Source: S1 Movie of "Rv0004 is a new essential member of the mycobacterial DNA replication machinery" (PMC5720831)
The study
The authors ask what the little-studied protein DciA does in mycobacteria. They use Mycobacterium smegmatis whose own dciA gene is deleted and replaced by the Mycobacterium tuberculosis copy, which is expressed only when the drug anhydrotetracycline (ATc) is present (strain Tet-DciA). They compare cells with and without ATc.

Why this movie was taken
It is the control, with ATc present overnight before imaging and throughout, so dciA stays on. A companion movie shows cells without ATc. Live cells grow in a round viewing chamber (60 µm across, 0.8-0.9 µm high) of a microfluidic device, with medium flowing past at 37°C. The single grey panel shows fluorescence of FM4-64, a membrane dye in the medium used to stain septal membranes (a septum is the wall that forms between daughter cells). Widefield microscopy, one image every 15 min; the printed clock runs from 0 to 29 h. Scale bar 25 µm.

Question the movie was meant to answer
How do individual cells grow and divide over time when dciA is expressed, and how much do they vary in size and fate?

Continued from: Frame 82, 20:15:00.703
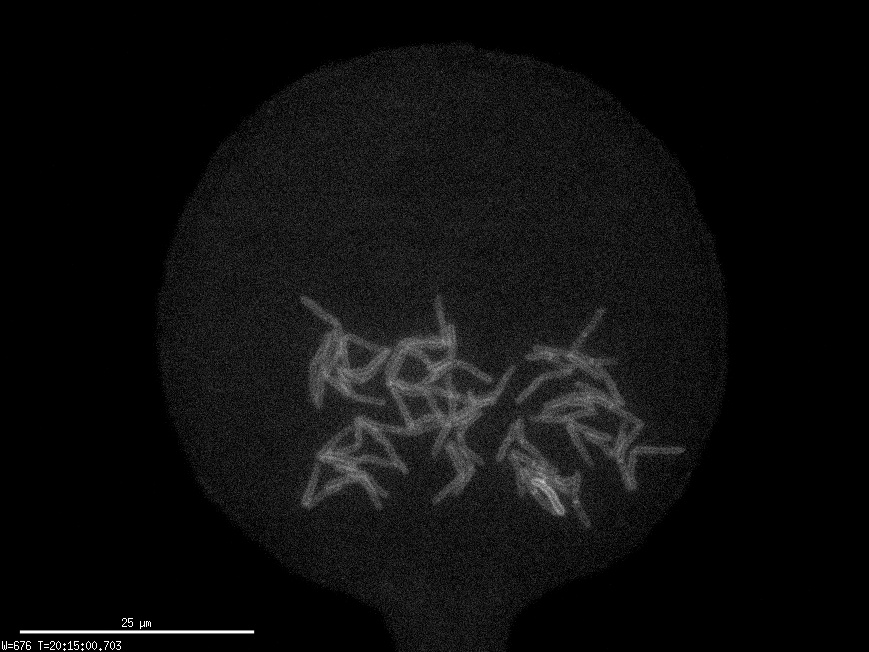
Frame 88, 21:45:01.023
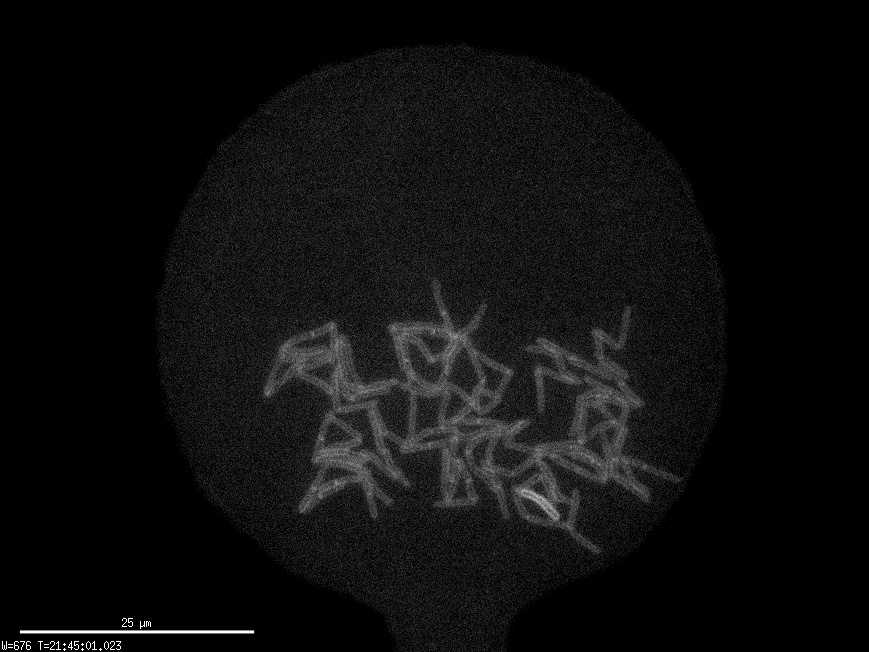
Both lineages keep dividing with DciA supplied, and sister cells are reshaping the colonies as rods fold at, or splay from, their joints. In the straighter founder's lineage, an arm facing the other colony kinks between 20:30 and 20:45, then folds into an angular loop by 21:15, probably a septum splitting on one side. An upper arm shows a second pole beside it by 21:15, and the two open into a V by 21:30, so sisters probably lay together there. The tail's sudden reach at 20:45 is mainly unfolding.

In the curved founder's lineage, the slender leg bends by 20:30 where its FM4-64 focus had stood, so that focus was probably a septum. The upper outer rod becomes a hook, then a zigzag, again suggesting division. The lower group touches the other colony from about 21:15; this is contact, not evidence of attachment.

The bright rod remains near 5 µm, as at 18:15, almost one colony doubling time earlier, so it is arrested rather than slow. Its staining rises from about 1.9 to 2.3 times the typical cell, mostly between 20:45 and 21:00. More dye is probably reaching its membrane, although its FM4-64-stained edges remain continuous. Lysis is not evident, and viability is unknown.

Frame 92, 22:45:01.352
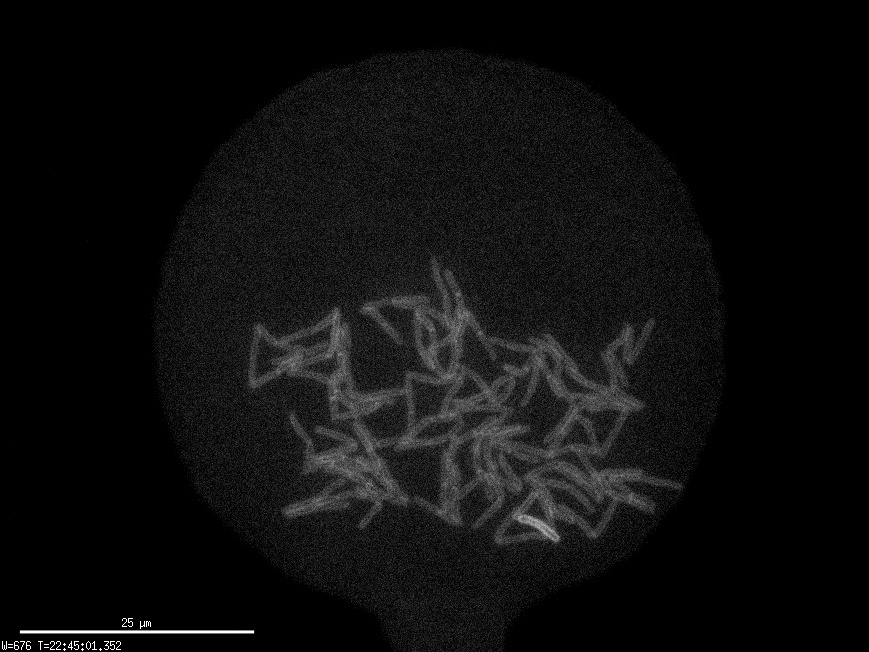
Joined sister cells keep separating in jumps, now at several places at once, while the two colonies merge physically. In the straighter founder's lineage, the recently formed angular loop opens between 22:00 and 22:15, and its arm then meets the curved founder's lineage. The upper loop stays closed until 22:30, then opens by 22:45 and frees a roughly 5 µm rod that remains hinged to its partner. The lower fan's triangle opens by 22:00. Steady elongation followed by abrupt opening again suggests that wall remnants store strain until they yield or pivot.

A rod at the base of the central pack changes partners at its ends by 22:15 and later bridges to the lower fan, probably by contact rather than new attachment.

In the curved founder's lineage, the tail folds into a V by 22:15, probably at the joint where it bent at 20:30. The bright rod still measures about 5 µm with continuous FM4-64-stained edges, so its arrest persists without visible lysis.

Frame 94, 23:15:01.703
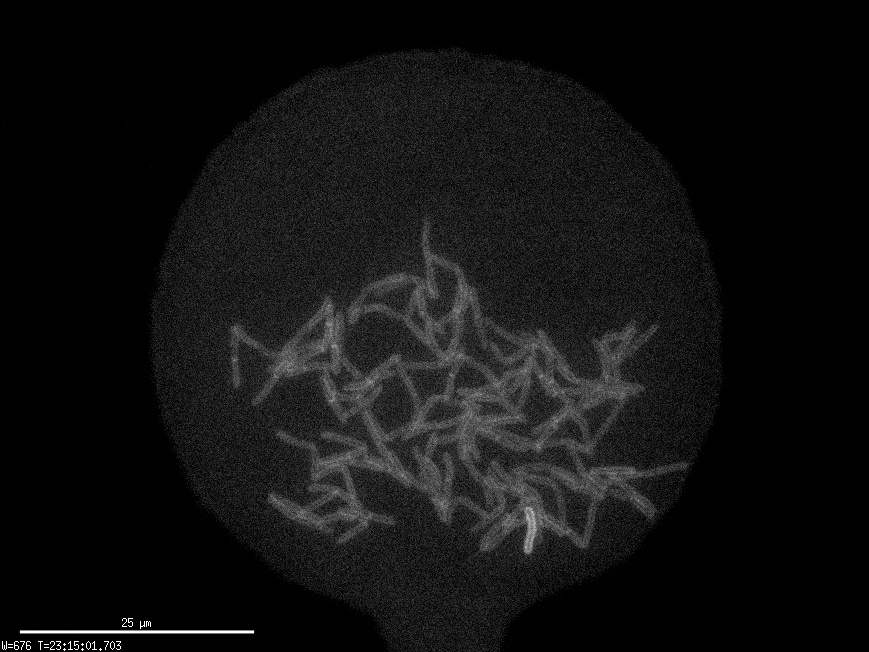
Growth-built strain is probably being released in several places at once, as hinged sisters unfold. In the straighter founder's lineage, the paired rods at the top become a zigzag by 23:00 and open further by 23:15, so their added reach of about 4 µm is mostly unfolding. The lower fan stays compact until 23:00, then splays into a ladder of jointed rods within 15 min.

The outer loop opens over the same step. Its roughly 6 µm arm carries an FM4-64 focus near mid-length, a good septum candidate. Other foci appear along nearby rods, suggesting asynchronous septation, though sharper focus could contribute.

The bridge between the lower fan and central pack has gone by 23:00, and a different rod reaches the pack by 23:15, supporting contact rather than attachment.

The bright rod swings upright as neighbouring cells fold together, yet remains about 4.7–5 µm with continuous stained edges: it is moved passively, still without visible growth or lysis.

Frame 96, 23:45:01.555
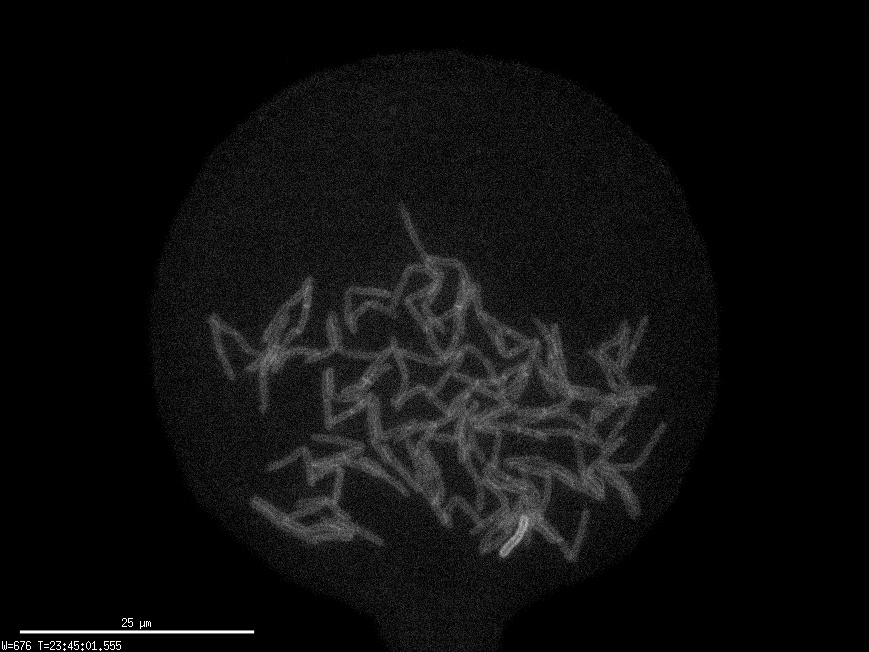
Joined sisters are folding and parting while the colonies spread, so growth-driven strain probably still outpaces removal of their wall links. In the straighter founder's lineage, the smooth upper arc kinks by 23:30 and becomes a sharply cornered hook by 23:45, as expected if a septum splits on one side. A nearby rod keeps an FM4-64 focus in both frames, a fresh septum candidate. The outer group moves about 2 µm outward as a bent link to the central pack straightens, while the lower ladder folds back into a bundle.

The outer arm's mid-length focus dims to about 1.2 times the rod's brightness but stays at the same site without a bend, so it remains a septum candidate, not yet visibly split.

In the curved founder's lineage, a leg loses contact with its hub by 23:30 and stays apart, probably a failed joint. An outer rod that had nearly reached the chamber wall swings through roughly 50°, probably pivoting under crowding or wall contact. The bright rod tilts but remains about 4.9 µm with intact stained edges.

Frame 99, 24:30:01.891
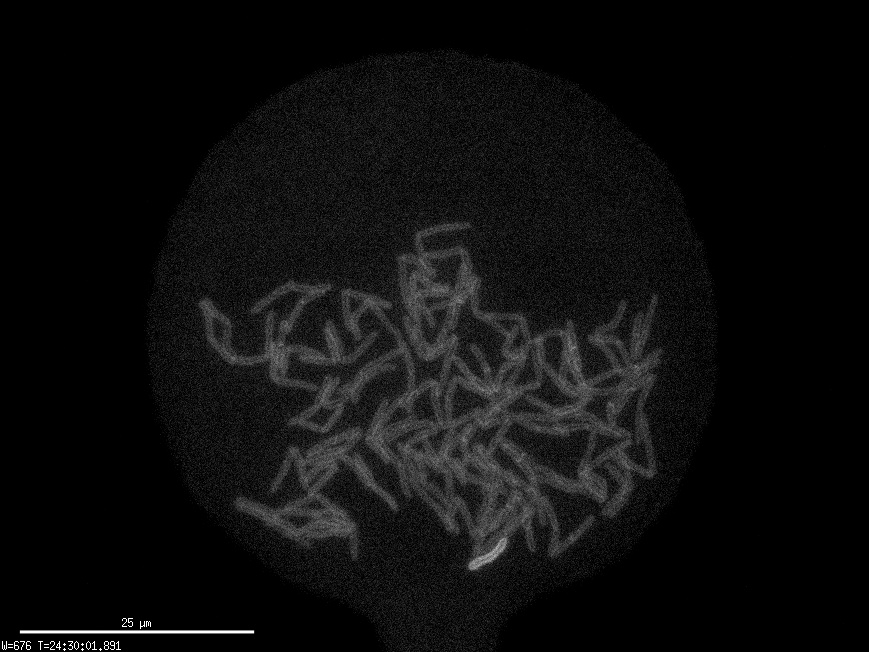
Sister cells keep bending apart at probable division sites while growth pushes the packed groups outward. In the straighter founder's lineage, the far outer arm, straight at 24:00 with its mid-length FM4-64 focus still faintly present, is bent at that spot by 24:15. The focus first stood out at 23:00, so this septum probably took over an hour to split. The uppermost arm is upright at 24:00, has an off-centre kink by 24:15 and is nearly right-angled by 24:30, leaving an outer segment of about 5.5 µm beyond a shorter stub. No clear FM4-64 band came first there, so a pivot at an older joint is possible. A narrow loop between these arms stays closed until 24:00, then one side's inner end comes free by 24:15, with a bend partway along it.

In the curved founder's lineage, the tail V opens by roughly 30° by 24:00, then holds. An FM4-64 focus along neighbouring upright rods persists as a septum candidate.

The bright rod is displaced to the colony edge between 24:00 and 24:15, yet stays about 4.9 µm with continuous stained edges. Crowding probably pushed it there, without visible growth or lysis.

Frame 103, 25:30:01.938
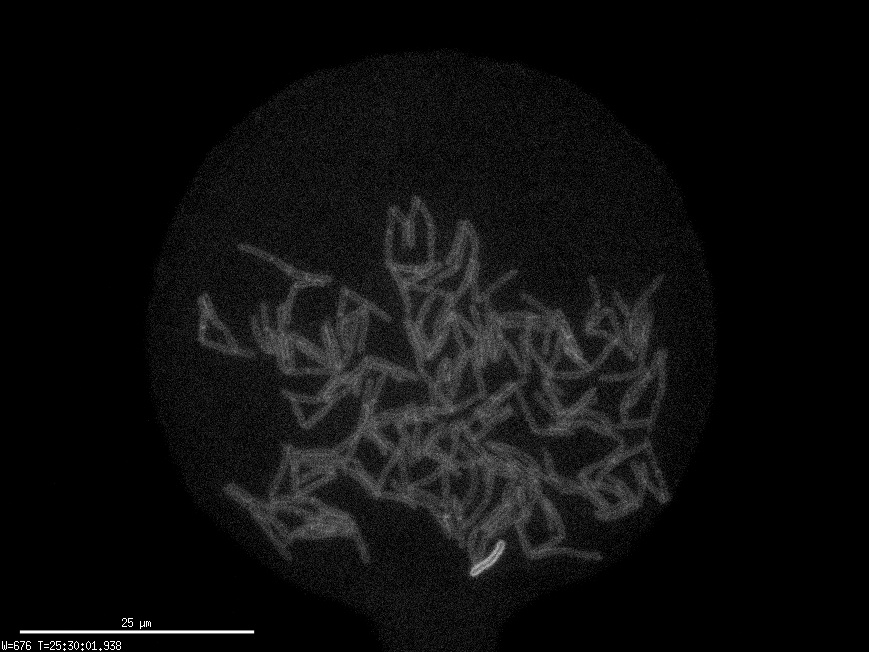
Sister cells keep folding at their joints, and growth now presses the colonies against their confinement. In the straighter founder's lineage, the uppermost hook closes into a loop by 24:45 and becomes an M-shaped chain with two sharp peaks by 25:30. That strengthens the case for a true joint at the earlier kink. The outer loop loses contact with the main cluster by 24:45 and remains a separate triangle, so a wall link there probably failed. From 25:15 an FM4-64 focus crosses one side of that triangle only about 1.4 µm from its outer corner, as an off-centre septum would. An upper arm of nearly 6 µm swings outward by about 60° between 25:15 and 25:30, too fast for growth alone.

In the curved founder's lineage, a lower arm pivots outward by 25:15 and one flank reaches the chamber wall, which probably now redirects growth-built force. The FM4-64 focus on the tilting upright rods persists all hour without a clear bend: a good septum candidate, not yet visibly split.

The bright rod rotates but stays about 4.9 µm, still without visible growth or lysis. A side-by-side pair elsewhere doubles in brightness at 25:00 only, probably because its cells stacked; the rod's lasting brightness is different.

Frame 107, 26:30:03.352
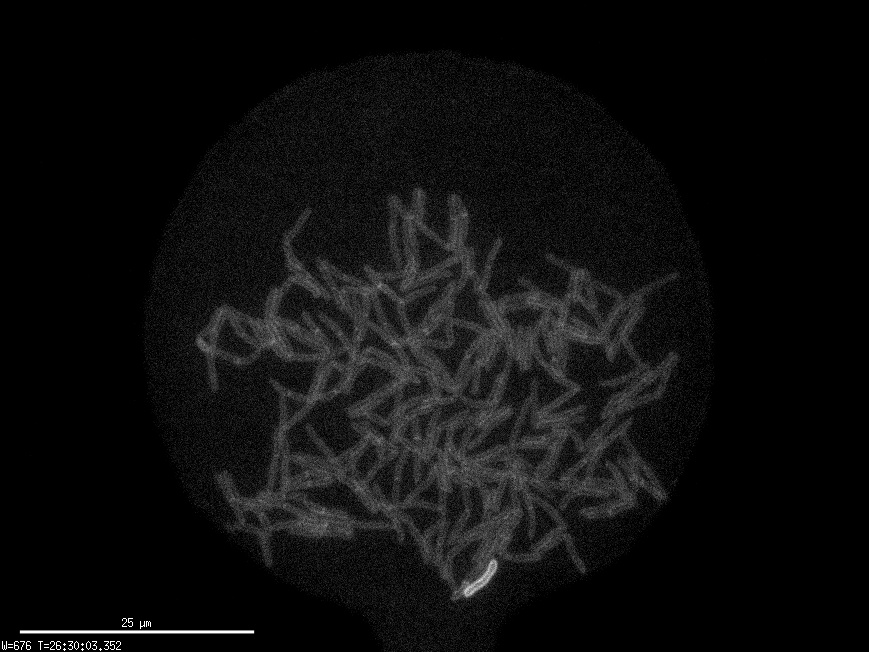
Crowding now fills the colony's interior as well as spreading its edges: cells elongate and fold into the gap between the two lineages, where rods fan across former open space by 26:15.

In the straighter founder's lineage, the upper arm swings upright by 26:00 and is kinked partway along by 26:30, either a recent division or an older joint. The M-shaped chain opens between 26:00 and 26:15, leaving nearly parallel rods. The outer triangle opens into a hook by 26:00, then meets the main cluster by 26:15, probably contact without reattachment. The short segment between its off-centre septum and the corner is brighter than its neighbours by 26:30. An arm of the lower fan swings up to touch the central group.

In the curved founder's lineage, a lower V collapses as its outer leg turns toward the wall. The rod with the persistent FM4-64 focus, straight at 25:30, is bent by about 40° exactly there at 25:45, so the focus was probably a septum that has now split on one side.

The bright rod shifts about 2 µm toward the chamber's opening, mostly after 26:00, as neighbours extend that way. Still about 4.9 µm, it brightens from about 2.8 to 3.3 times the typical cell, without growth or lysis.

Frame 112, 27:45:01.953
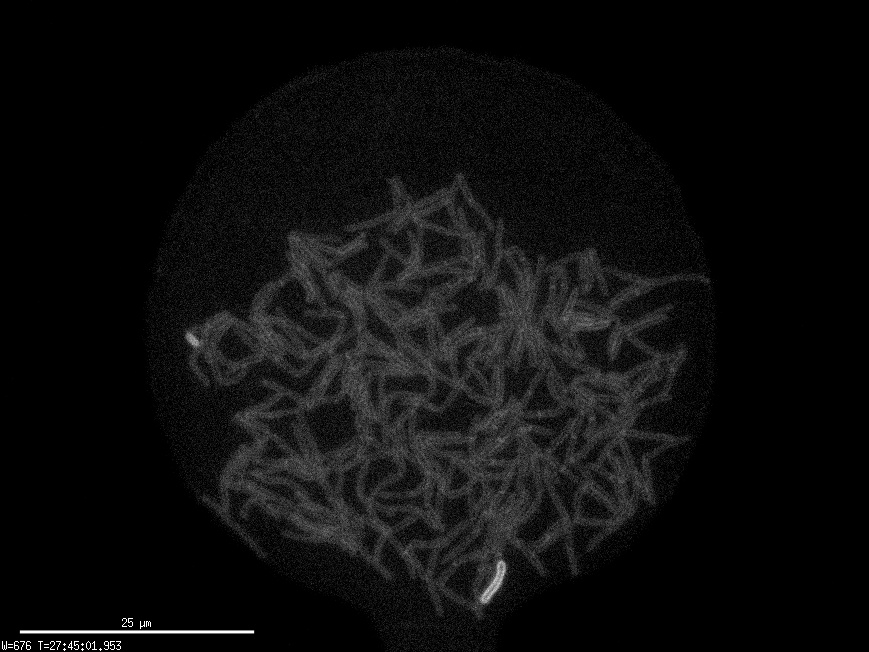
A second cell has now become strongly FM4-64-stained, so abnormal fates occur more than once even with DciA supplied. At the outer corner of the straighter founder's far loop, the short segment already bright at 26:30 reaches about 2.4 times the typical cell's brightness by 27:15 and 2.7 times by 27:45, while nearby rods stay dim. It is only about 1.7 µm long and lies where a focus had crossed the rod 1.4 µm from the corner at 25:15–25:45. It is therefore probably a very short daughter cut off by that off-centre septum, whose envelope then became more accessible to dye or was damaged. A septum would not be expected to keep brightening this way, but death is unproven.

Most other cells keep growing. An arm of the curved founder's lineage reaches the wall by about 27:15 and bows slightly, while rods of the lower fan come to lie along the wall, probably under growth pressure. At the top, upright rods fold into a peak by 27:15, and the kinked arm beside them folds sharply by 27:30, probably at joints.

The original bright rod turns more upright but stays near 4.9 µm, still without lysis.

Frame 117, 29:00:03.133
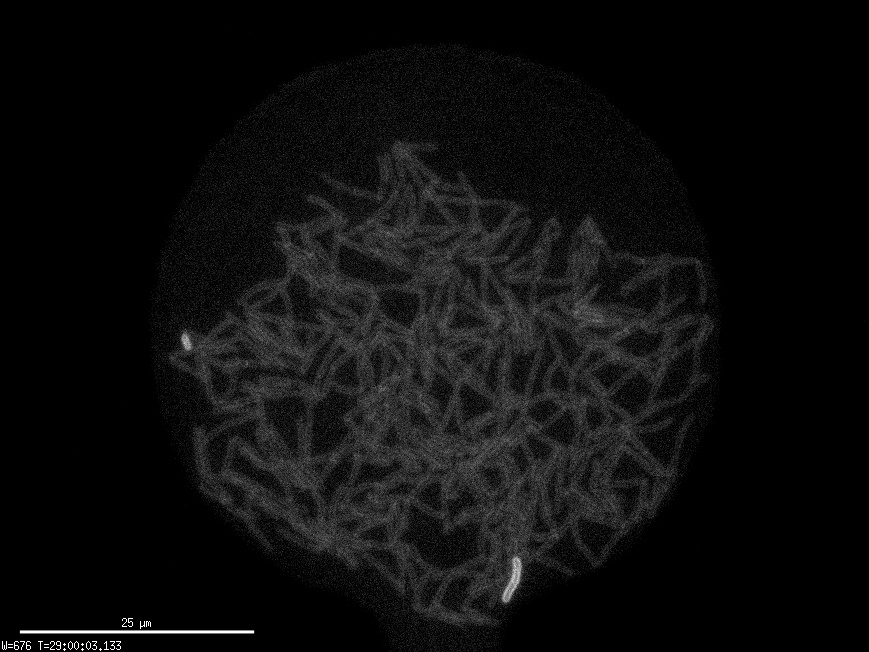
With DciA supplied, the population is still dividing and spreading after 29 h, and the chamber wall now shapes it. In the curved founder's lineage, the arm that had bowed against the wall turns its tip along it by 28:15 and forms a nearly right-angled corner by 29:00. It was probably two joined sisters buckling at their division site. Rods near the chamber mouth fold by 28:30 into a chain across it, perhaps helped by flow, and a gap opens behind them.

In the straighter founder's lineage, the top splays by 28:15 and its peak ends about 3 µm farther out, partly by unfolding. The far loop collapses between 28:15 and 28:30.

The short bright body rotates but remains about 1.7 µm while its staining climbs to about 3 times the typical cell, further evidence against a septum. The bright rod stays near 4.9 µm and is now about 4 times as bright as the typical cell. Its length has not changed measurably since about 14:00, so its arrest has lasted some 15 h, while its membrane went on taking up dye, without visible lysis. Both are exceptions: no obvious long filament appears, though overlap prevents a full count.

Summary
*M. smegmatis* rods elongate, build a septum and split, and sister cells often stay hinged while they grow past each other. With *M. tuberculosis* DciA supplied, this cycle ran from two founders (0:00) to a colony filling much of the chamber by 29:00. The area covered by cells doubled about every 4.2 h with little change, roughly a hundredfold in all. The straighter founder grew from about 7 to 10 µm in 2 h and had divided by about 3:15.

Division had a repeated signature: an FM4-64 focus crossed a rod, which later bent at that point. It is seen from the first daughters (2:30, bent by 3:00) and again at 6:15–6:30, 7:45–9:00, 9:45–11:00, 13:15–14:00, 18:15–18:30, 23:00–24:15 and in a rod bent at 25:45. From 15:30 the chains began breaking apart, probably as elongation strained remnants of shared wall. The lineages met near 21:15, and by 27:15 an arm was bowing against the chamber wall. Two cells departed from this pattern: a non-growing rod that became strongly stained (clearly by 18:15) and a short bright body (from 26:30).

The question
The movie answers this partly. Most cells kept growing and dividing without becoming obvious filaments. Resolved straight segments were mostly 3–6 µm, a moderate spread. Splitting followed the first visible focus by about 15 min to 2 h, and one arm that could be followed took about 3.5 h between divisions (3:00 to 6:30). Fates were mostly proliferative, with the bright rod (near 4.9 µm) and the short body (about 1.7 µm) as rare exceptions, about 0.4% of the stained area at 29:00.

A full distribution of sizes and division times cannot be obtained, because cells overlap. Replication was not seen. In the companion movie without ATc, strongly stained cells or joined groups about 15 µm long are present by 18–21 h and bright cells make up about 3–7% of the stained area at 21–28 h, so DciA loss probably makes this fate commoner and the cells longer. That is one movie of each kind.

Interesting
1. The bright rod kept the same length from about 14:00 to 29:00 while its neighbours multiplied. It looked ordinary at first and brightened only from about 17:15, to four times the typical cell, so arrest came before the extra staining. It may be dormant, dying with an opening envelope, or short of DciA, since it resembles bright cells in the companion movie. I am fairly sure of the arrest and its order, not of its cause. A viability dye, a DciA reporter and a wild-type control would help separate these.

2. Sisters swung about persistent joints, then separated abruptly. In other work *M. smegmatis* daughters snap apart within about 10 ms and stay hinged (PMC4999543), while RipA depletion leaves chains (PMC2262848). I am confident of hinging where a focus came first, less so at other corners. Photobleaching a cytoplasmic reporter would test whether compartments are separate; changing RipA levels or stopping flow would test enzyme and mechanical contributions.

3. The short body lies where a focus had crossed a rod about 1.4 µm from a corner (25:15–25:45), so it is probably a tiny daughter of an off-centre septum. Its staining rose soon afterwards. It may have received too little, perhaps no chromosome, or have been damaged as the septum closed. I am fairly sure of its origin, unsure of its fate. A nucleoid marker and a septal marker would distinguish these.

